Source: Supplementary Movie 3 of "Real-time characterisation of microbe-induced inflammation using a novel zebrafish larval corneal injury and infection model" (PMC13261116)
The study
The authors scratch the cornea of anaesthetised 3-day-old zebrafish larvae with a needle, bathe them in inflammatory mediators or live bacteria, and film the innate immune cells.

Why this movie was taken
It is a 3D reconstruction (IMARIS) of an injured cornea infected with Pseudomonas aeruginosa, 1 h post-infection, from spinning disc confocal stacks (15 slices, 2 µm apart; methods state one stack every 20 s). Stated colours: basal epithelial cells green (K19:EGFP), neutrophils blue (LysC:mTurquoise), macrophages magenta (mfap4:tdTomato-CAAX), bacteria yellow (CellVue Claret Far Red). The opening frame also has orange cells, a colour not in the legend; they are probably macrophages, but this is unsure. Some views are computed: cells as smooth surfaces, bacteria as spheres. The view changes; the scale bar reads 50 µm in the first frame and 10 µm in the last. The printed clock runs from 2.000 to 29.793 s, which fits poorly with 20 s sampling and may not be real time.

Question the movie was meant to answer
Where are the bacteria in relation to the injured cornea, and how do neutrophils and macrophages relate to them?

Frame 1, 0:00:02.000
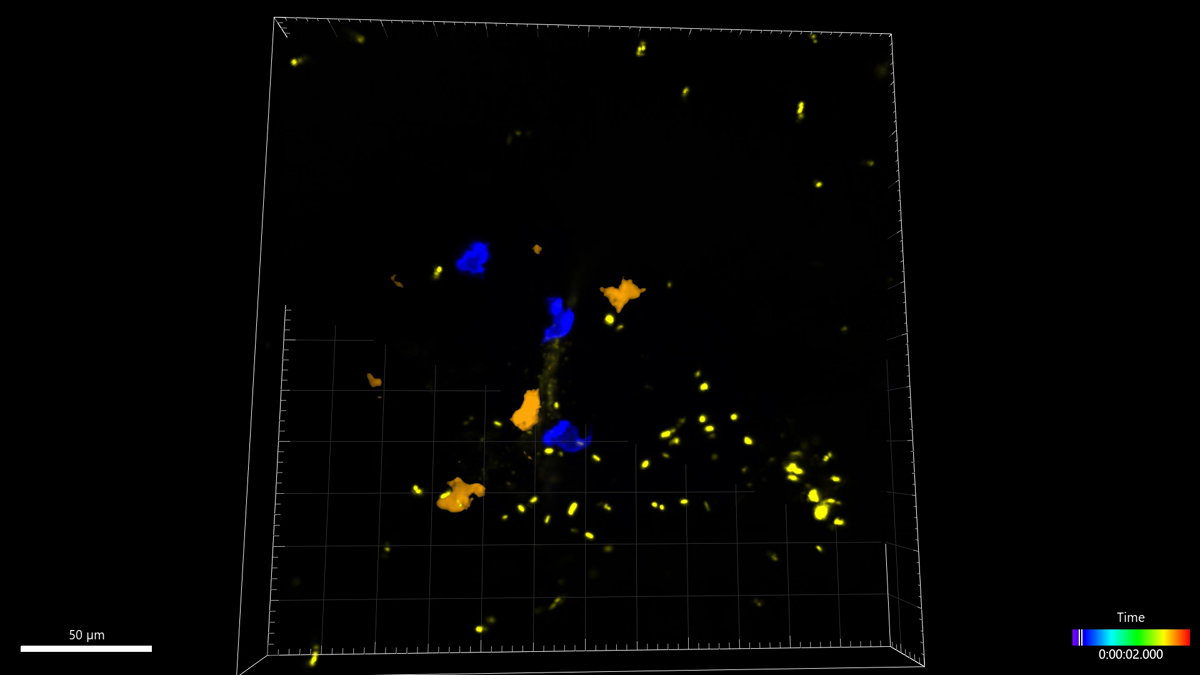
The larval cornea at 3 days is a thin epithelium over the front of the eye, whose tight surface normally keeps bacteria on the outside. A needle scratch breaches that barrier, and damaged cells and bacterial products can then call in neutrophils, fast-moving killers, and macrophages, which engulf microbes and debris. The experiment asks where Pseudomonas settles relative to the wound and which phagocytes reach it. The K19 basal epithelial signal is not evident here, so wound edges and tissue depth cannot yet be placed.

About 1 h after infection, both phagocyte types appear to be present while many bacteria remain free. Dye-labelled rods and small clumps are scattered unevenly, densest in a patch to one side where no phagocyte is seen. Three LysC neutrophils, compact or lobed, lie along or near a faint band of bacterial dye, which may mark the scratch, with dye trapped in damaged tissue. Three larger irregular cells, probably macrophages though their colour is not in the legend, sit nearby, one with blunt projections; the smaller fragments could be thin processes or debris. Bacterial signal overlaps one neutrophil and one probable macrophage, which suggests contact or uptake, but overlap in this projection could also mean bacteria lying above or below the cell.

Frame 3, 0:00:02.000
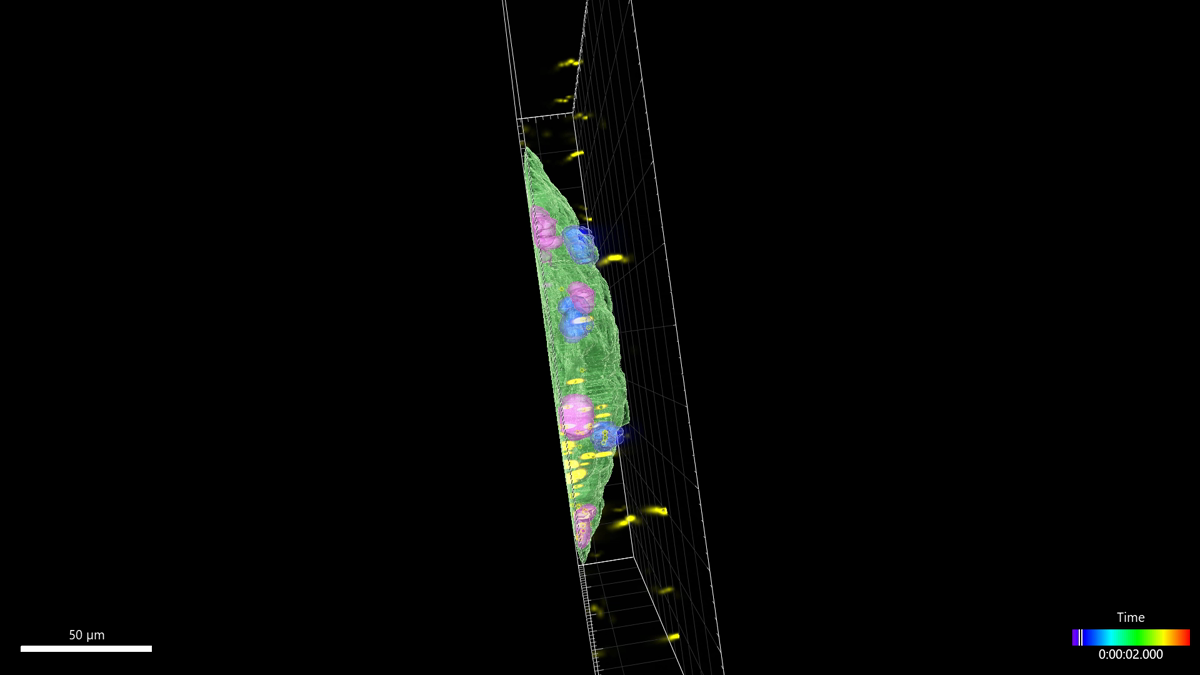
The clock has not advanced, so no cell behaviour can be read here; the same moment is now seen edge-on, which adds depth. The K19 basal epithelium forms a shallow dome, its convex side presumably facing outward, although the flat side coincides with the edge of the imaged volume and may be a cut. Several bacteria lie clear of this convex face, probably outside the tissue, whereas others crowd within the dome's depth, as expected if the scratch gave them entry.

Phagocytes lie at the same levels as the epithelium: two neutrophils sit near its convex margin, while macrophages mostly lie toward the flat side. Several macrophages match the heights of the earlier differently coloured cells, supporting their identity as macrophages. Bacterial signal overlaps the lower neutrophil and a large macrophage beside the crowded bacteria, consistent with uptake, but the see-through surfaces and depth-stretched signal leave contact or mere overlap possible.

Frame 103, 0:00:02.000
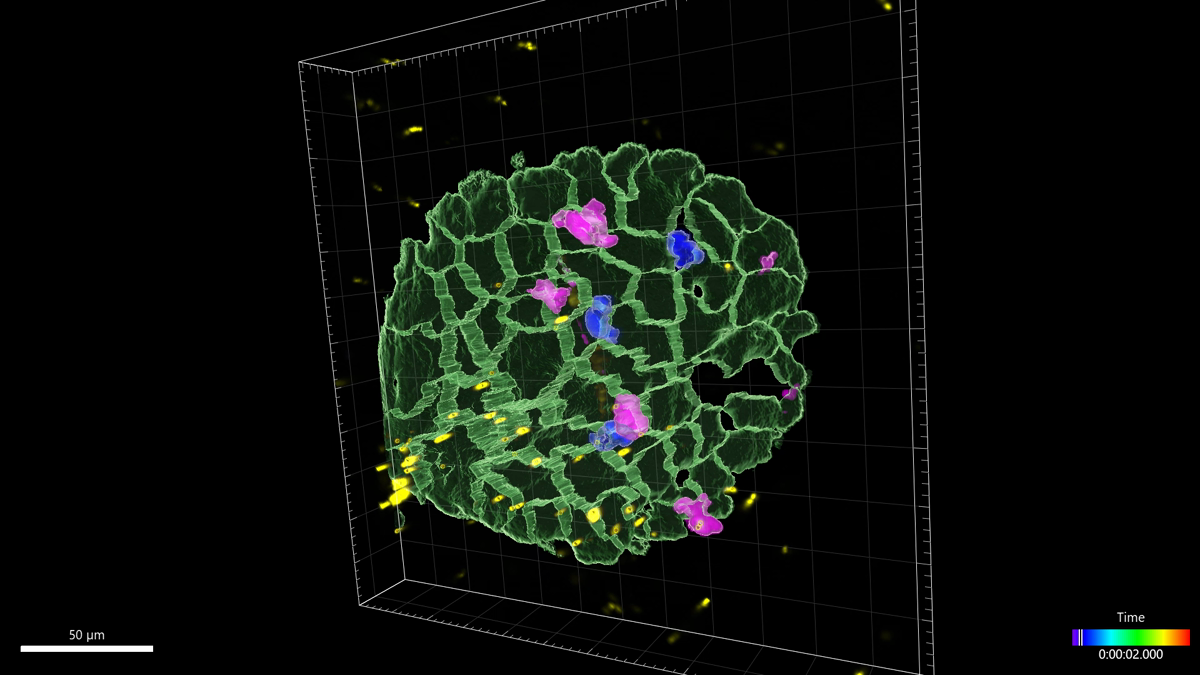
The clock still reads the same moment, so no cell has demonstrably moved, but turning the cornea face-on tests which contacts are real. The K19 basal cells form a sheet of closely fitted polygons, interrupted by a notch at one margin and several small holes. These could be wound damage, but weak labelling or surface thresholding would look similar. Bacteria concentrate elsewhere, where the cell borders look crumpled, so this area is probably also injured.

This view corrects two earlier readings: the crowded bacteria lie tens of micrometres from the large macrophage, with no phagocyte among them, and the bacterium that seemed to overlap the middle neutrophil sits beside it. Conversely, the large macrophage and lower neutrophil stay together as the angle changes, supporting true proximity. Bacterial signal also stays on the macrophage at the lower margin, favouring attachment or uptake. Phagocytes have therefore reached the cornea, but probably not yet its densest bacterial cluster.

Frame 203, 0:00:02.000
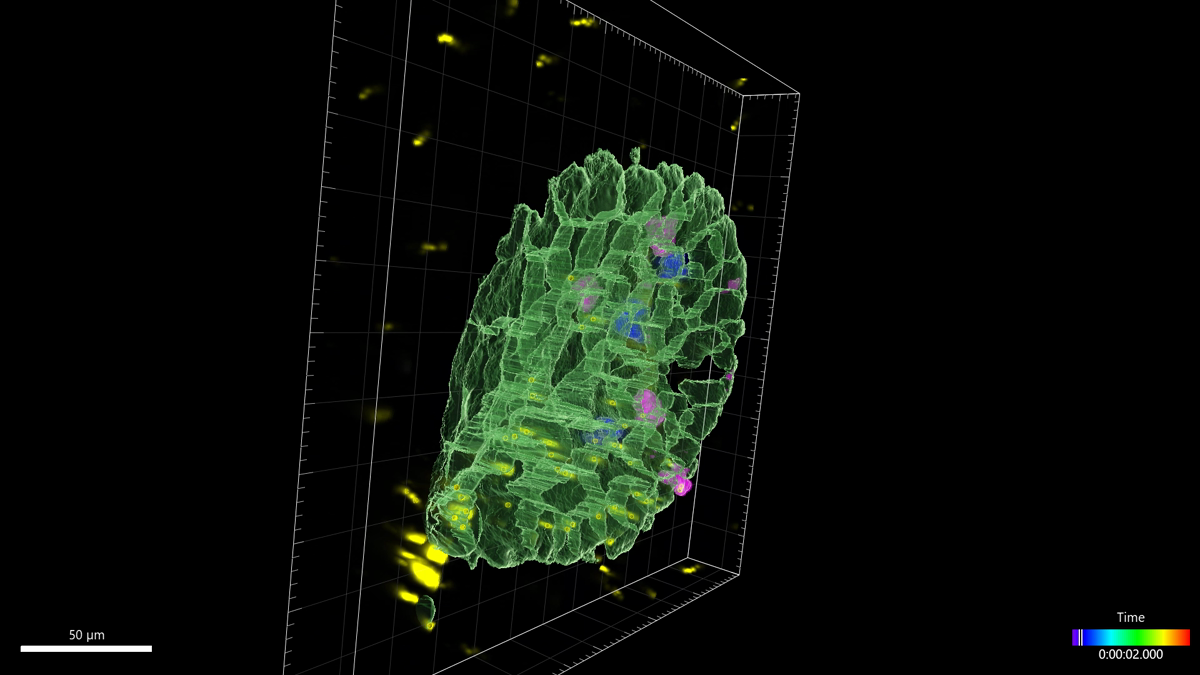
The cornea is still at the same moment on the clock, so none of these phagocytes has demonstrably moved; turning the tissue refines where they stand. Face-on, most basal-cell borders thin to lines, showing that the broad bands were side walls seen obliquely. Where bacteria are numerous, however, borders stay thick and kinked, which supports local disruption, though stretching or rendering could contribute. The densest bacteria lie partly just beyond the sheet's margin and partly over or within its adjoining corner, with no phagocyte there.

One earlier note needs correcting: the lower neutrophil and large macrophage separate by a few micrometres as the angle changes, so they are neighbours rather than shown to touch. The marginal macrophage keeps bacterial signal through most of the turn, still favouring attachment or uptake. Face-on, the middle neutrophil and large macrophage lie along the faint dye band, consistent with recruitment to a scratch, while the upper neutrophil borders an epithelial gap, possibly damage.

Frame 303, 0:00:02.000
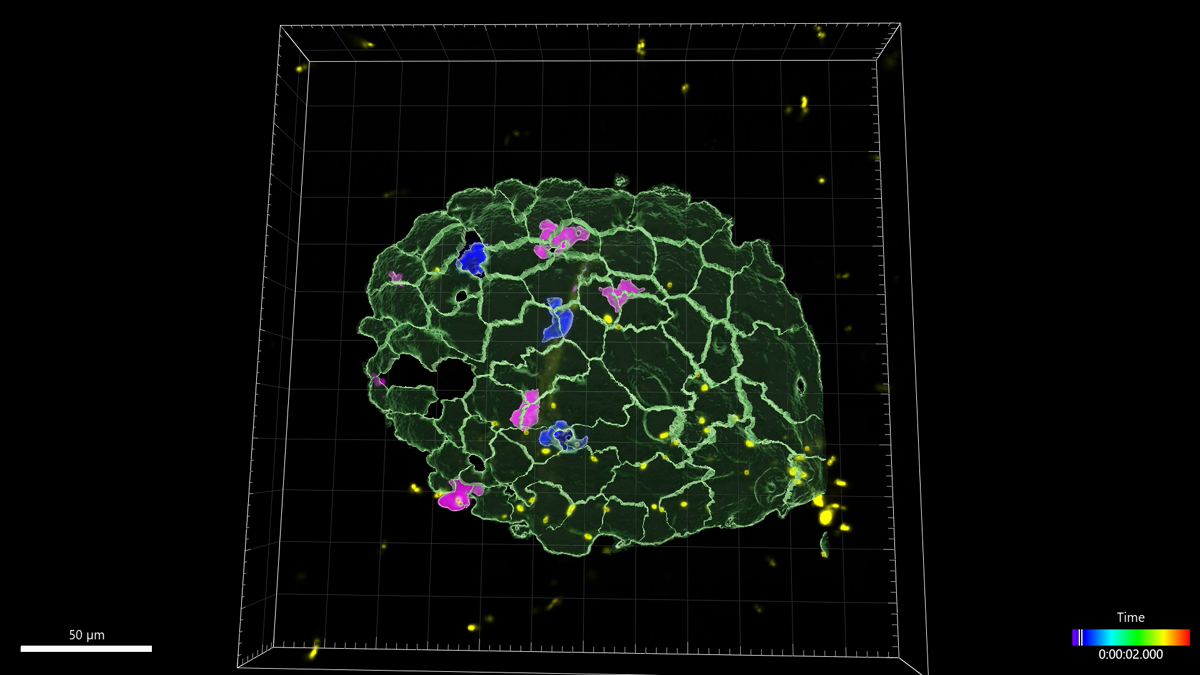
The printed clock has still not advanced, so no migration or uptake can be claimed, but passing the cornea through a true edge-on view sharpens the layering. The upper and lower neutrophils protrude beyond the convex K19 face, while the middle neutrophil and several macrophages stay within the rendered tissue depth. Together with the upper neutrophil filling part of an epithelial gap, this suggests that some neutrophils sit at or on the presumed outer surface, possibly having crossed through damage. Depth blur makes exact layers uncertain.

Bacteria also occupy more than one level: a few lie outside near the protruding neutrophils, many within the tissue depth, and the dense cluster toward the flat side, still without a phagocyte. The marginal macrophage keeps its bacterial signal, further favouring attachment or uptake. The earlier link between bacteria and thick, kinked borders weakens, because many bacteria lie among thin, ordinary-looking borders and the thickest ones may be tilted walls.

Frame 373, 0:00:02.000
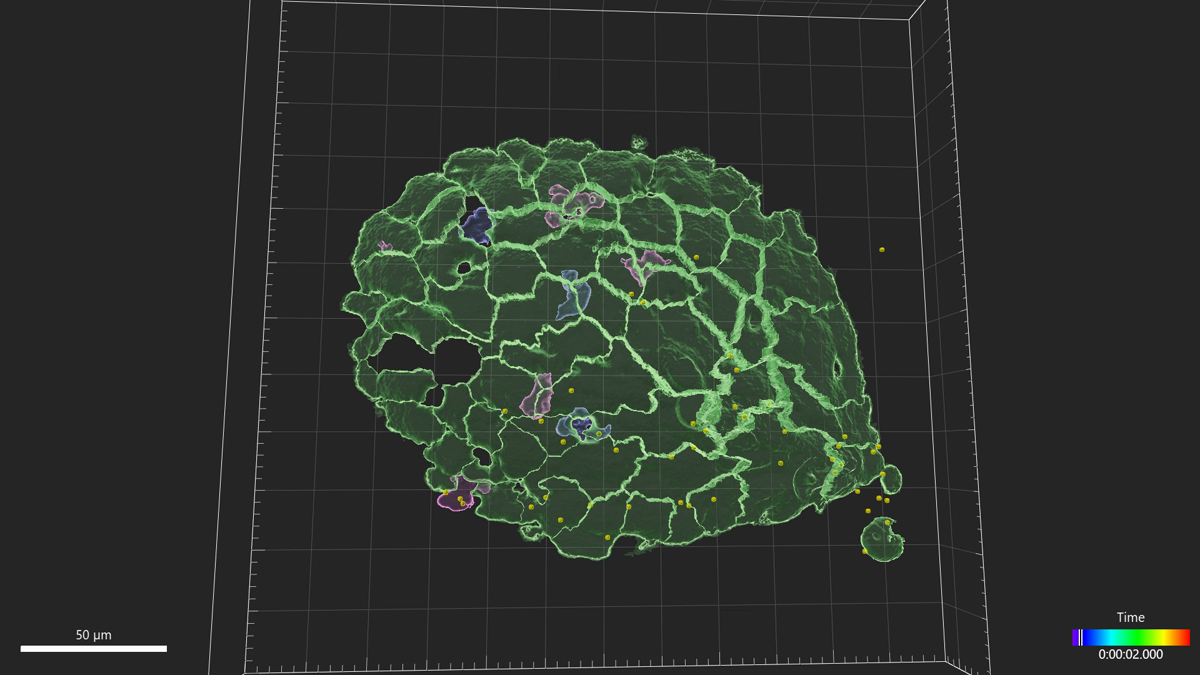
The infection is still held at one moment, so no bacteria have been cleared. The dye signal is now replaced by spheres, and most bacteria far from the cornea were simply not modelled. Through the translucent phagocyte surfaces, about three bacteria fall within the outline of the marginal macrophage, strengthening the case for attachment or uptake. One also overlaps an edge of the lower neutrophil, while the upper and middle neutrophils and the other large macrophages contain none in this view.

At the corner with dense bacteria, a sliver of K19 surface is uncovered as a rounded piece about 13 µm across, smaller than most basal cells and apart from the sheet, with a second, smaller piece at the sheet's corner and bacteria at their edges. They may be basal cells or fragments dislodged by the scratch; in airway epithelium, *Pseudomonas* prefers injured sites over intact cells (PMC10062669). A cut or segmentation fragment remains possible. The faint dye band received no spheres, so the earlier reading of it as trapped bacterial dye marking the scratch weakens.

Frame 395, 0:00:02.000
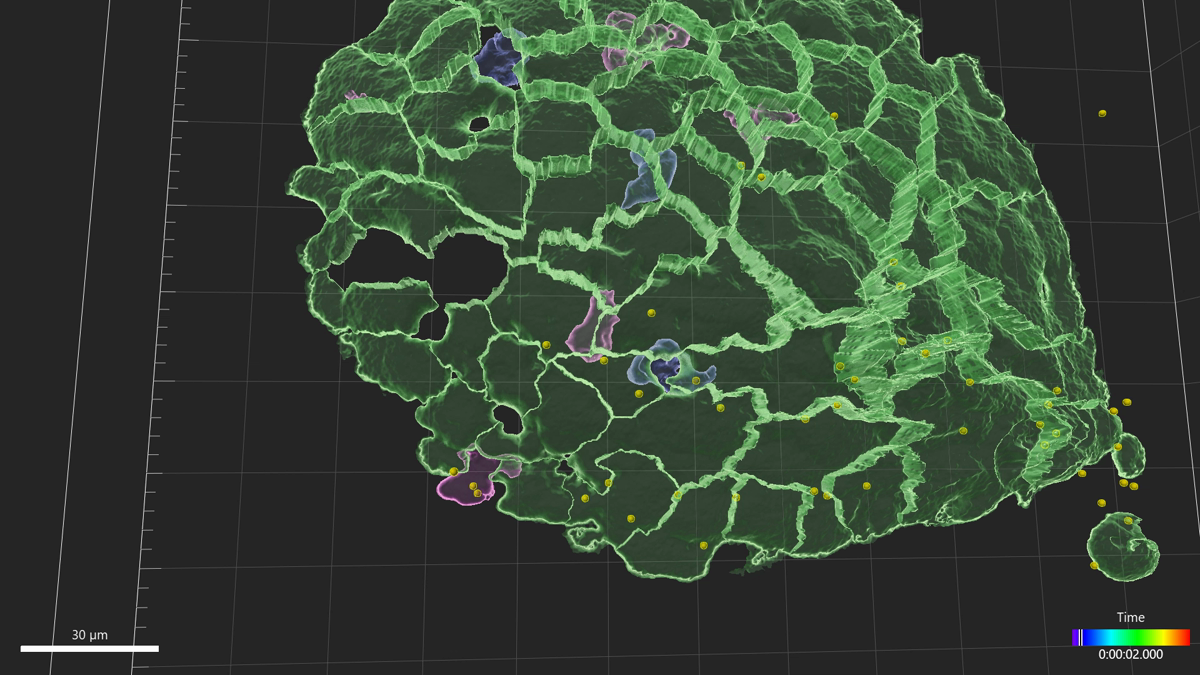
The infection is still held at one moment, so nothing has migrated or been engulfed; a closer, more tilted view mainly tests the sites of contact. Basal-cell borders now broaden into ribbons even where no bacteria sit, so the thick borders near bacteria are mostly side walls seen obliquely and are poor evidence of injury.

At the marginal macrophage, two bacteria stay within the cell outline and a third lies at its edge, still favouring uptake or attachment. The lower neutrophil's core shows unveiled, ringed by K19 surface, while its outer parts appear through that surface, so it probably straddles the epithelial sheet. One bacterium remains on its edge.

The two largest epithelial gaps are roughly cell-sized and have no bacteria beside them; the only phagocyte signal near them was a small macrophage-marker fragment at the margin in earlier views. They may be unlabelled or lost cells rather than an infected wound. Bacteria instead cluster at the opposite corner, around two rounded K19 pieces, possibly dislodged cells, still without a phagocyte.

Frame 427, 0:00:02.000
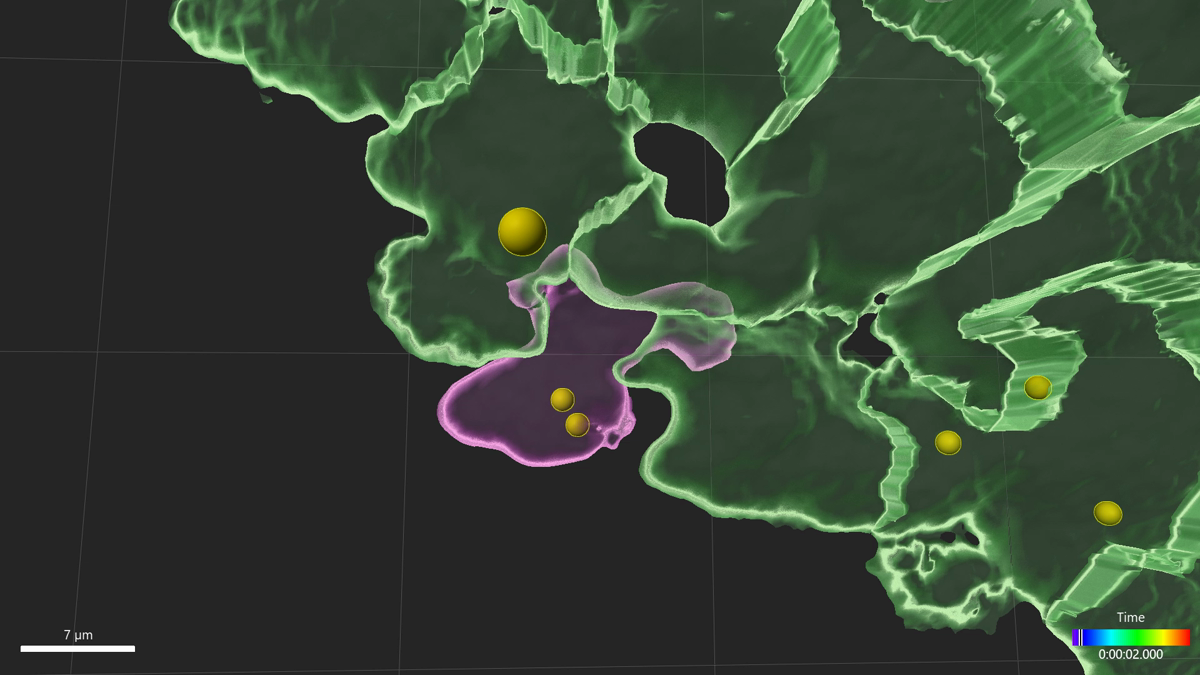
The infection is still held at one moment, so uptake has not been watched happening, but closing in on the marginal macrophage separates likely captured bacteria from a mere neighbour. Two bacteria, under 2 µm apart, keep their place inside its outline and look slightly veiled by its surface, as expected if they were engulfed, perhaps into one or neighbouring phagosomes. Bacteria just above or below the cell could still look similar.

The third bacterium corrects my earlier reading: it shifts clear of the macrophage and looms larger through perspective, so it lies nearer the viewer, over the adjoining basal cell, and is probably free.

The macrophage's rounded body fills a notch between basal cells, while its upper end and a side lobe show through the K19 surface. It probably extends along or beneath the epithelium from its edge, which would let it sample bacteria there, although that edge may be only the limit of labelling or imaging.

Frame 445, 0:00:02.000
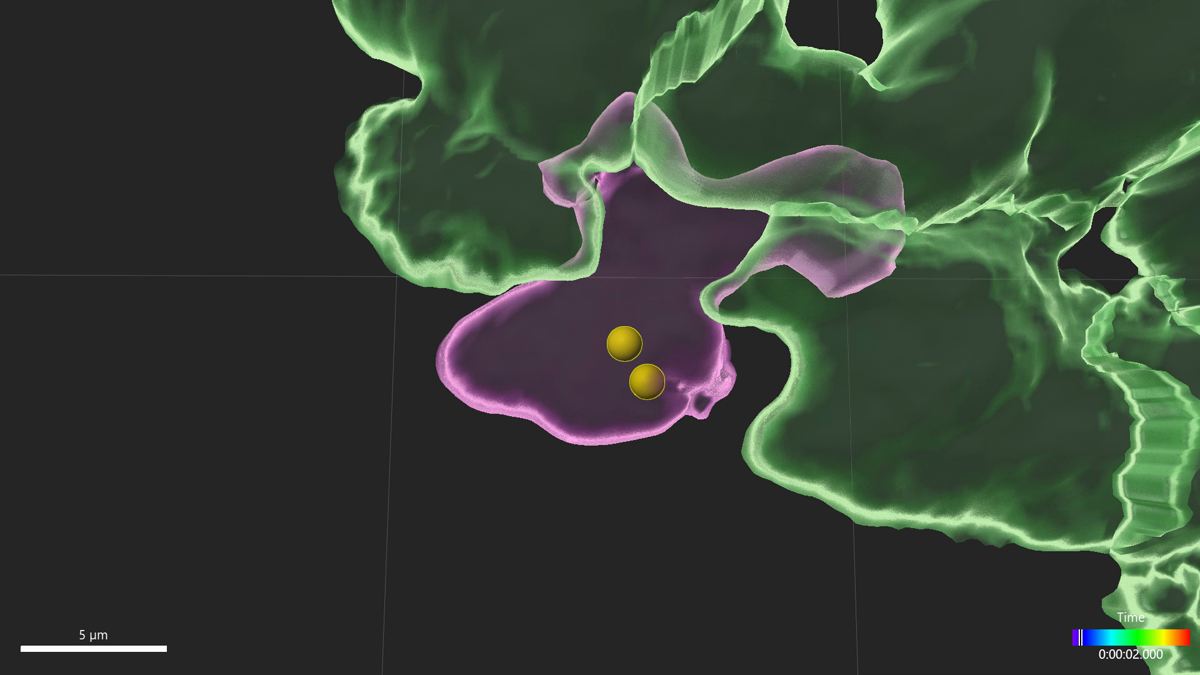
The infection is still held at one moment, so neither uptake nor killing has been watched, but moving in on the marginal macrophage gives a useful depth test. Its two bacteria enlarge in step with the cell and keep their places inside its outline, whereas the bacterium over the neighbouring basal cell swells faster and slides out of view. The pair therefore lies at about the macrophage's own depth, which weakens the idea of chance overlap from well above or below. Engulfment is now the likeliest reading, though bacteria stuck to its surface are not excluded. The veil noted earlier is slight: only one of the two shows a clear tint, so it is weak evidence of enclosure.

Beside that bacterium, the macrophage edge bears a small, perforated frill. The tdTomato-CAAX label marks membrane, so this may be a ruffle of the kind macrophages use to explore and engulf, or a ragged edge left by surface modelling.

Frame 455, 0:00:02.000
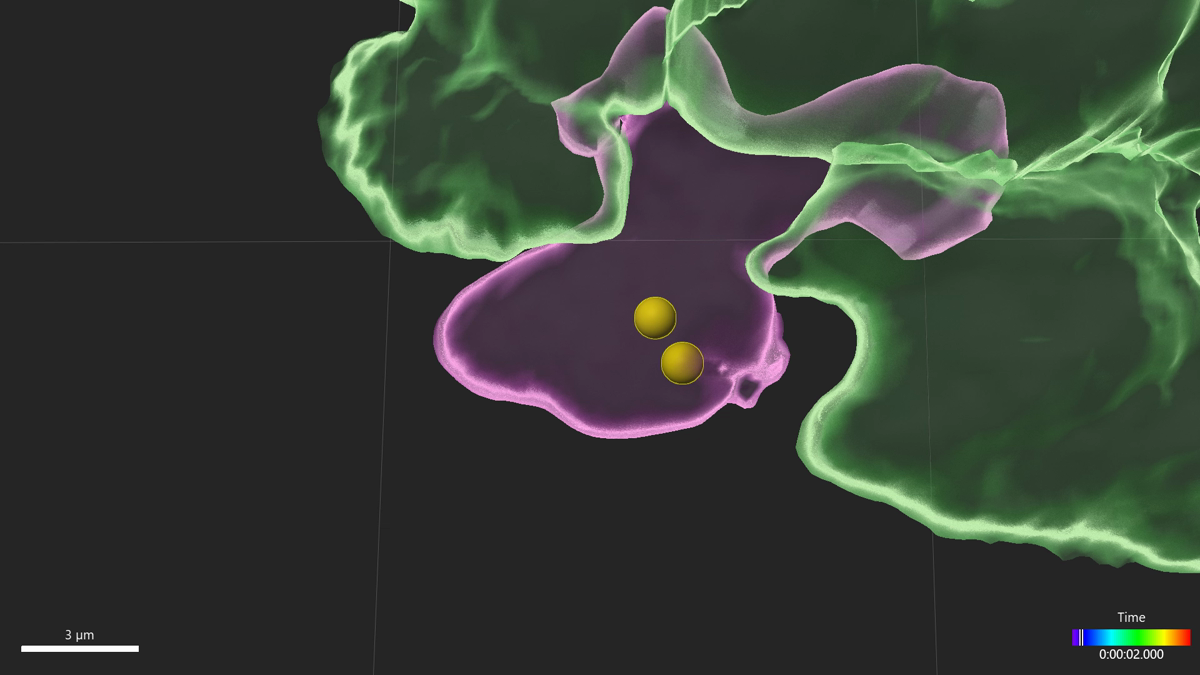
The infection is still held at one moment, so the macrophage has neither moved nor engulfed anything on screen. Its two bacteria keep their spacing and places as the view closes in, so engulfment remains the likeliest reading, and only one still looks tinted.

What becomes clearer is how the macrophage fits into the epithelium. Its rounded body lies beyond the labelled margin, then narrows to a neck roughly 5 µm wide between two basal cells. Beyond the neck, its upper end and side lobe show through the K19 surfaces, and the side lobe spans the border between two neighbouring basal cells, whose ridge crosses in front of it. Since the turn through the edge-on view, the cornea's convex and presumably outer face has been toward the viewer, so the macrophage probably reaches beneath or between these cells. Macrophages in other tissues explore such spaces with flexible protrusions, but this shape alone cannot show whether it is entering, leaving or staying put. Surface modelling may also have smoothed the neck.

